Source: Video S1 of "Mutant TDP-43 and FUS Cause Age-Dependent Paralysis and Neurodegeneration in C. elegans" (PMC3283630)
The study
The authors made worms that express full-length, untagged human TDP-43 or FUS, wild type or with an ALS-linked mutation, in the 26 GABAergic motor neurons (unc-47 promoter), and test how these proteins affect movement and neurons.

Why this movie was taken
It belongs to a set filming different strains in liquid culture at time 0 and after 6 hours. This one is mutant TDP-43 (A315T) at time 0. Age-synchronised young adults were put in 96-well plates, 20 µl and about 20-30 worms per well, at 20°C on a shaker. It is a single greyscale stereomicroscope view of worms in a well; there is no fluorescent marker. The methods give a camera rate of 300 frames per second, but the real time between the frames of this file is not confirmed. No clock or scale bar is shown.

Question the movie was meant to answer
How do mutant TDP-43 worms move, if at all, at the start of liquid culture, as a reference for the later time point?

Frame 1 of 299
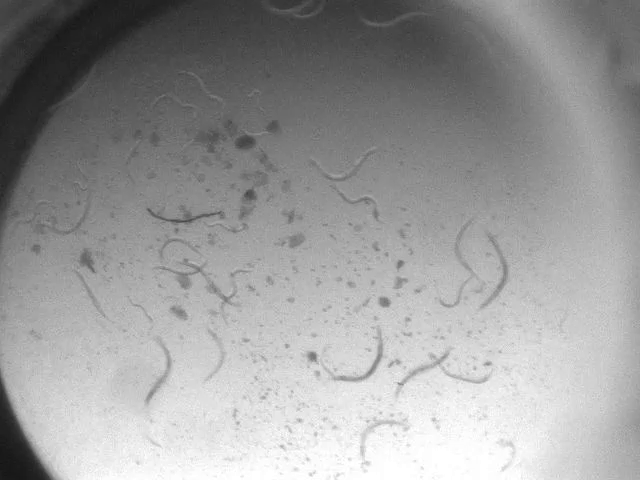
These worms swim by bending the body dorsally and ventrally, with longitudinal body-wall muscle working against a pressurised, elastic cuticle. In wild-type worms, cholinergic motor neurons contract muscle on one side and also excite GABAergic D-type neurons, which release GABA onto the opposite muscle and relax it. This cross-inhibition keeps the two sides from contracting together, and in liquid it supports fast, C-shaped thrashing, typically about two cycles per second in healthy adults. Here the GABAergic neurons carry human TDP-43 A315T while the cholinergic neurons and muscle do not, so the experiment asks whether the inhibitory half of the circuit still copes at the start of sustained swimming. Loss of GABA signalling need not paralyse a worm; it can also weaken or slow its bends.

At this first moment, the worms are spread through the well and hold different postures: several are curved into deep, smooth C shapes, others are S-shaped, and a few are nearly straight. Muscle on one side is therefore probably shortened more than on the other in many animals, and the worms are not in step. They do not look uniformly rigid or shrunken, but a still posture cannot separate active swimming from a held bend, so motility must be judged from the following frames.

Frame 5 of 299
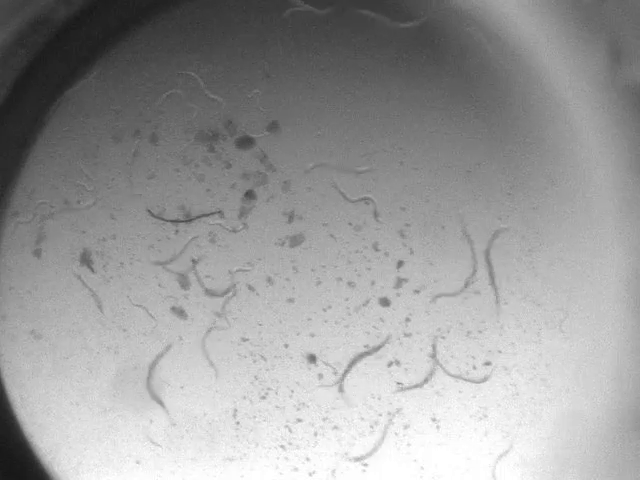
Many mutant worms are actively swimming: over this short interval, muscle that was shortened on one side relaxes while the other side takes over. The deep-C worm in the lower centre opens, passes through a nearly straight shape and begins to curve the opposite way. The lower-left worm also reverses its curvature. Debris around them stays put, so muscle rather than flow from shaking drives these changes.

In the outer worm of the pair at the right, the new bend appears at one end while the rest still holds the old curve, as expected for a wave travelling along the body, probably from the head. GABAergic neurons carrying A315T therefore have not prevented alternating bends in these animals, although inhibition could still be weakened. Other worms, including the S-shaped one near the centre, barely change; they may be pausing, impaired or dead.

Several bends nearly reverse in four frame steps, too fast for a worm if these were 1/300 s apart, so the real spacing is probably longer.

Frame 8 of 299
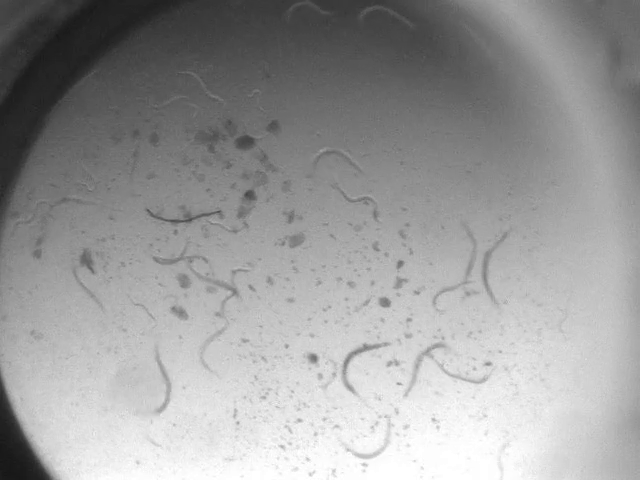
The swimming mutants keep alternating: the lower-left worm, which reversed before, now bends back the other way, passing through an S before settling into a C. Opposite bends briefly coexist along its body, as expected if the switch travels rather than striking one whole side at once. In other worms, such coupling comes partly from B-type cholinergic neurons, which sense bending of the neighbouring segment.

The lower-centre worm completes the turn it had begun. Most of its bending comes early, then the deep C barely changes, probably as contracting muscle nears balance with cuticle stiffness and fluid drag. Several worms higher in the well also arch from flatter shapes, so A315T in the GABAergic neurons has not abolished deep bending.

In the crossed pair, one worm reverses while its partner hardly moves; the S-shaped worm near the centre and the dark one left of it also stay still. Their stillness could be a pause, impairment or death.

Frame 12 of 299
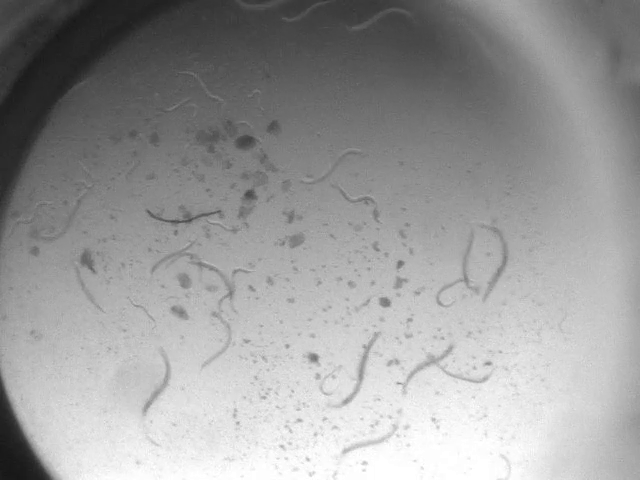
The swimmers are now reversing their deep bends, and in several the switch starts at one end and travels along the body. The lower-centre worm, which held a deep C, first straightens at its lower end and then bends that end the opposite way while the upper half still keeps the old curve, leaving an S. The outer worm of the right-hand pair curls over from its upper end. If these worms swim forward, the leading ends are probably heads.

Elastic recoil of cuticle and stretched tissue probably helps open the C, but the counter-bend needs fresh contraction on the other side. D-type neurons normally help relax the previously shortened muscle, and other work finds this inhibition matters most for fast undulation. A315T therefore has not abolished these handovers, but without real frame timing they could still be slow.

The central S-shaped worm, the dark worm and the crossed partner remain still, making a very brief pause less likely.

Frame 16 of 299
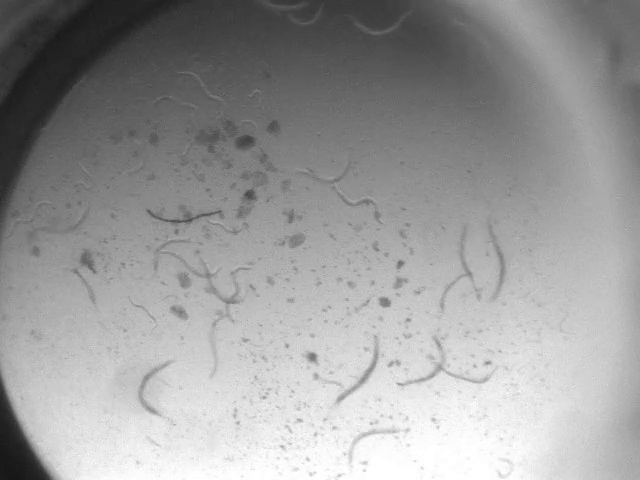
The swimming mutants complete the reversals already under way, with the new bend moving along the body and the old one fading ahead of it. In the lower-centre worm, the curve is sharpest near its lower end, then spreads to mid-body while that end straightens, so muscle there is already relaxing as the middle takes over. The hook at the upper end of the outer right-hand worm likewise opens, leaving the bend at mid-body. This sequential release suggests that inhibition, passive recoil, or both still clear contraction behind the wave; posture alone cannot show how much A315T-expressing neurons contribute.

The lower-left worm forms a deep C opposite to its old upper bend, mostly early in the interval, then slows near full bend. Two tightly curled animals also uncurl, one small and thin enough to be a larva, so these curls were not fixed.

The central S-shaped and dark worms remain motionless, and the crossed partner barely changes.

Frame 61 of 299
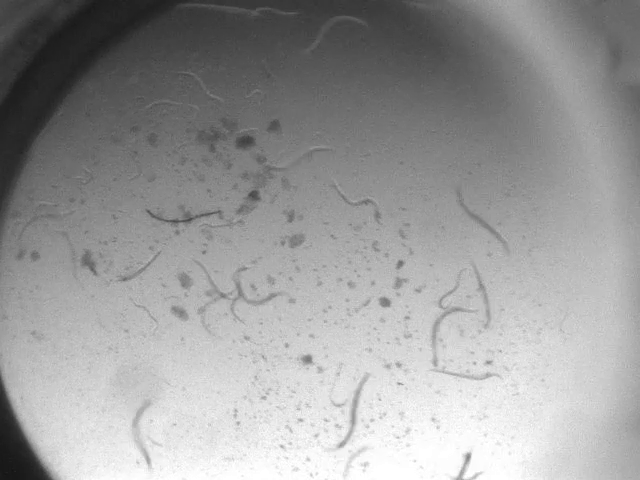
The mutant worms sustain repeated swimming rather than a few isolated bends. The lower-centre worm goes from a C through an S to the opposite C and back in about 12-13 frames, the lower-left worm in a very regular 11, and the uppermost right-hand swimmer in about 14. Each animal therefore keeps its own steady rate: both sides of the body still contract and release in turn, with no sign of lock-up or fading bends. If these worms beat at a typical 2 Hz, the file would run near 25 frames per second; that is a guess, but 300 would imply an implausible 23 Hz.

The thrashing produces modest net travel: the lower worms shift by roughly a body length or less, while the swimmer of the crossed pair has moved almost clear of its partner. The partner never beats, yet it is not rigid: its body flattens and its upturned end begins to fold over to the opposite side, even after the swimmer has left it. Fluid pushed by neighbours, slow elastic relaxation or feeble muscle activity could all do this. The central S-shaped and dark worms keep their shapes through several of their neighbours' cycles, so they are probably paralysed, dead or persistently quiescent. Such differences between animals cannot be pinned on A315T without controls.

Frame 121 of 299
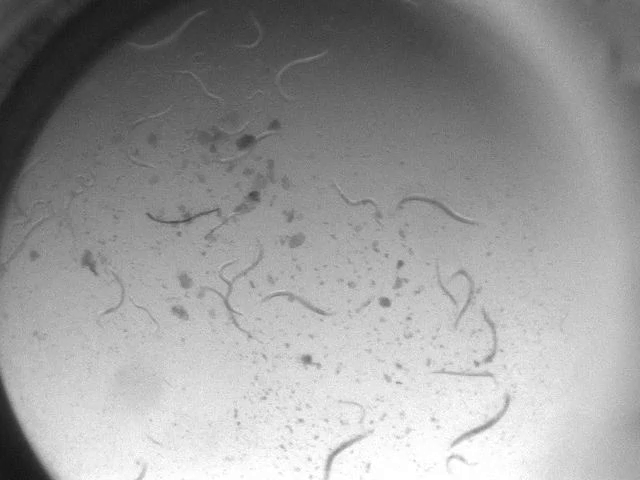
The swimming mutants keep their rhythm, with no visible run-down over the roughly four to five cycles since frame 61. The upper right-hand swimmer passes from a U to an arch and back in about 13-14 frames and the worm just right of the central cluster in about 14, while the thick worm at lower right takes 14-15 and the lower-left worm, now leaving the view, still takes 11. The spread is thus between animals and not a change within one. Bends remain deep and still reverse, so transmitter release and muscle contraction are keeping up with demand. In other work, loss of GABA transmission lowers swimming frequency (PMC7986531); here A315T leaves usable rhythm, but mild slowing cannot be excluded without a confirmed frame rate and control worms.

The apparent coil at the right is two animals, a thin and a thicker worm, that keep overlapping while each bends, so it is not evidence of both sides contracting together.

The central S-shaped and dark worms stay fixed. The crossed partner has become nearly straight, and its end has finished folding over to the other side by about frame 90; since then it has held its shape, which fits passive displacement better than swimming.

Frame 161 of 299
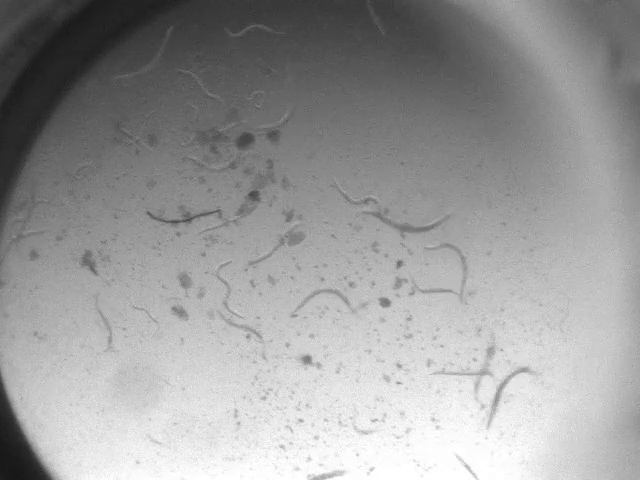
The mutant worms still show no sign of tiring: the upper right-hand swimmer goes from U to arch and back in about 14 frames, and the worm right of the central cluster takes about the same, with deep bends. Excitation and release of muscle on the two sides therefore still alternate reliably.

Their rhythm does not always look uniform. The thick lower-right worm keeps a nearly straight outline from about frame 139 to 152, roughly one full cycle of its neighbours, then bends into a C and reverses. During that time its outline briefly shortens and thickens and then lengthens again, so it may have rolled and be beating toward and away from the viewer; a brief pause is also possible, but muscle locked short is not. A small worm near the top likewise holds a tight loop, then opens it.

The thin and thicker worms at the right still touch or overlap for most of the interval, yet each keeps bending.

The S-shaped and dark worms remain fixed. The straight partner does not react as a swimmer crosses it, though they may lie at different depths.

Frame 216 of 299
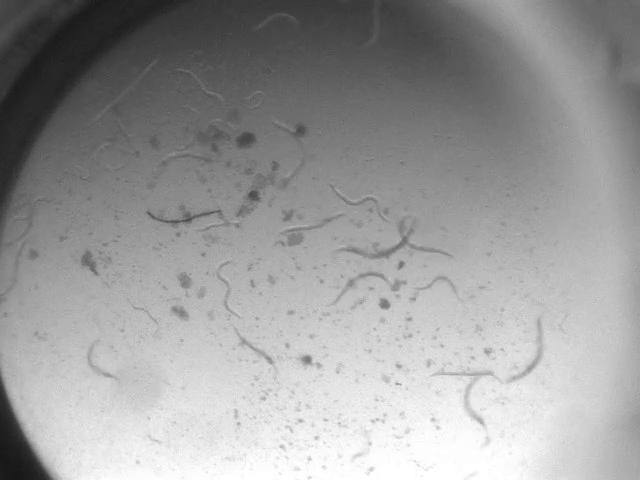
Most swimming mutants still alternate their two sides at nearly the same pace over about four more cycles, so excitation and relaxation of muscle show no general run-down. The upper right-hand swimmer, the worm right of the central cluster and a worm that has swum into the lower-left region from beside the cluster each take about 14-15 frames, all with deep bends. This lower-left worm is not the faster 11-frame one that left the view, so its rate says nothing about fatigue.

One animal does slow: the worm just below the central S-shaped group lengthens its cycle from about 16-17 to 20 frames while still making full, opposite bends. Fatigue, a behavioural change or contact with its surroundings could explain it.

The thick lower-right worm again looks almost straight for several frames, then bends mainly its upper half before forming a deep opposite C; a turning bias, a pause or a roll could give this uneven beat.

The thin and thicker worms have parted, and the thicker one now overlaps the upper right-hand swimmer. The central S-shaped, dark and straight worms remain fixed. A worm near the upper-left edge looks straight but repeatedly shortens and lengthens about every 13 frames as it drifts, so it is probably beating toward and away from the viewer.

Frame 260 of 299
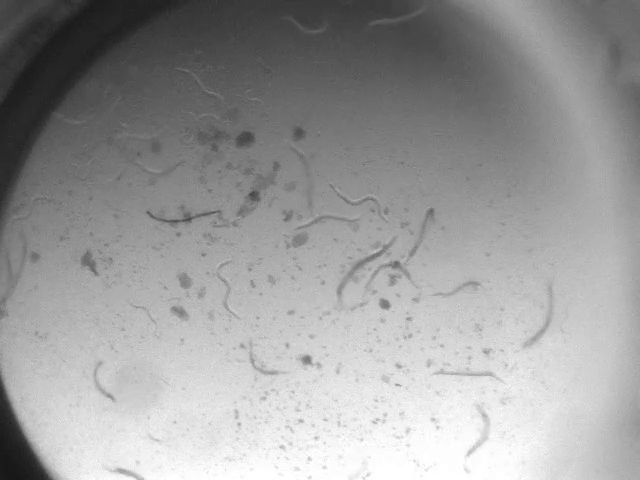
Most of the mutants still swim without clear run-down: the thick worm by the central cluster goes from C to opposite bend and back in about 14 frames, and its right-hand neighbours in about 14-17, so muscle drive and release remain coupled on both sides. The worm below the cluster is the exception, now needing about 23-26 frames per cycle, though its bends still reverse fully.

The worm that had overlapped the thick one winds into a tight loop, opens through a hairpin and extends within about 10-12 frames, keeping only a hooked tip. This resembles a deep turn, with one side strongly contracted and then released, so muscle was not locked short.

Beats still vary. The lower-left worm keeps a straight outline for about eight frames, but it appears to shorten and then lengthen again before forming a deep C, so it may be bending out of the plane of view instead of pausing. The thick lower-right worm, now near the far right, passes through straight without stalling every 13-15 frames and bends to similar depth on both sides, which argues against a fixed one-sided weakness.

The straight-looking upper-left worm moves off along the edge, as expected for a swimmer. The dark worm, the straight partner and at least three S-shaped worms remain fixed.

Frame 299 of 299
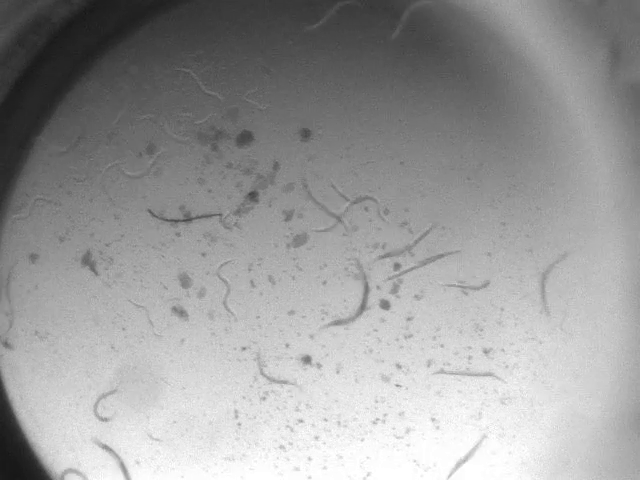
The swimming mutants finish the recording with both sides of the body still taking turns. The thick worm by the central cluster, which is the earlier upper right-hand swimmer, passes from one C to the opposite C and back in about 14-15 frames, against about 14 before, so this animal shows little or no slowing. Others diverge: a swimmer near the upper rim has quickened to 11-12 frames, while the worm below the cluster still takes about 20.

The swimmer at the far right looks straight from about frame 262 to 276, yet in that time its outline shortens by about a quarter and recovers, then shortens again, before ordinary opposite bends return every 13-14 frames. The two worms right of the cluster also look nearly straight for several frames, and one appears shortened with a dark tip before extending. All are probably bending partly toward or away from the viewer, so several apparent pauses may be rolled swimmers that kept beating.

The dark, straight and central S-shaped worms remain fixed, cause unknown. At time 0, A315T in GABAergic neurons therefore leaves many worms able to thrash. Whether this declines needs the 6-hour movie, and attributing it to A315T needs control strains.

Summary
These worms swim when cholinergic motor neurons contract muscle on one side while GABAergic D-type neurons normally relax the other. Here the GABAergic neurons carry human TDP-43 A315T. By frame 5, several worms were already reversing their bends. By frames 12-16, S-shaped intermediates showed bends travelling along the body, with muscle releasing behind them. Beats continued to frame 299, and most steady swimmers took 11-15 frames each, so one of them had time for roughly 20 cycles. Rates differed between animals more than within them: the first lower-left worm kept 11 frames until it left view near frame 130, and the upper right-hand swimmer stayed near 14-15 throughout. One worm below the central cluster slowed from about 16 to 20-26 frames, while one near the rim quickened to 11-12. There is thus no general run-down. Debris lies still until swimmers arrive, then wobbles, so the worms move the fluid and not the reverse. Other animals, including the central S-shaped and dark worms, never beat, and the crossed partner only straightened and folded one end over. Real time is unconfirmed.

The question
Many A315T worms swim vigorously at time 0, with deep alternating bends, while a minority do not visibly swim. The movie answers this clearly as a description: frames 1-16 show reversals and travelling bends, and tracked worms keep beating to frame 299. As a measured reference it answers only partly. Beats per second cannot be given without the true frame interval, worms overlap or leave view, and some are too faint to score. The study's own time-0 movies of N2 and of unc-47p::GFP worms help: their steady swimmers mostly take about 14-18 frames per beat, and both also contain motionless S-shaped worms. Gross slowing is therefore not evident here and stillness is not specific to A315T, but the N2 file repeats every third frame, so timing may not be comparable. In the 6-hour A315T movie few worms bend, and those that could be tracked cycle much more slowly, so the vigour seen here is the right contrast.

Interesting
First, two neighbouring swimmers cross the line nearly in phase for three to five beats (about frames 173-233). Physical or fluid contact could entrain them, as reported for crowded swimming worms, or their periods may simply match. Confidence is low, because the line cuts different body parts of drifting worms. Track midlines of isolated and paired worms and compare phases.

Second, immobile worms lie among vigorous swimmers, a split rather than a graded weakness. They could be paralysed, quiescent or dead, and pale ones could even be shed cuticles; similar ones occur in the control movies. Their lack of beating is certain within this clip; cause is unknown. Test with touch, pharyngeal pumping, a viability dye and non-transgenic siblings, then image their GABAergic neurons.

Third, several swimmers looked straight for half a cycle to a full cycle, but outlines of the upper-left and far-right worms shortened and lengthened meanwhile. They were probably rolled and beating out of plane; pauses or uneven inhibition remain possible for others. The lower-right worm's early one-sided bending later evened out. Confidence is moderate for rolling, low for a neural cause. Test with two-view tracking, dorsal-ventral identification and calcium imaging of muscle on both sides.

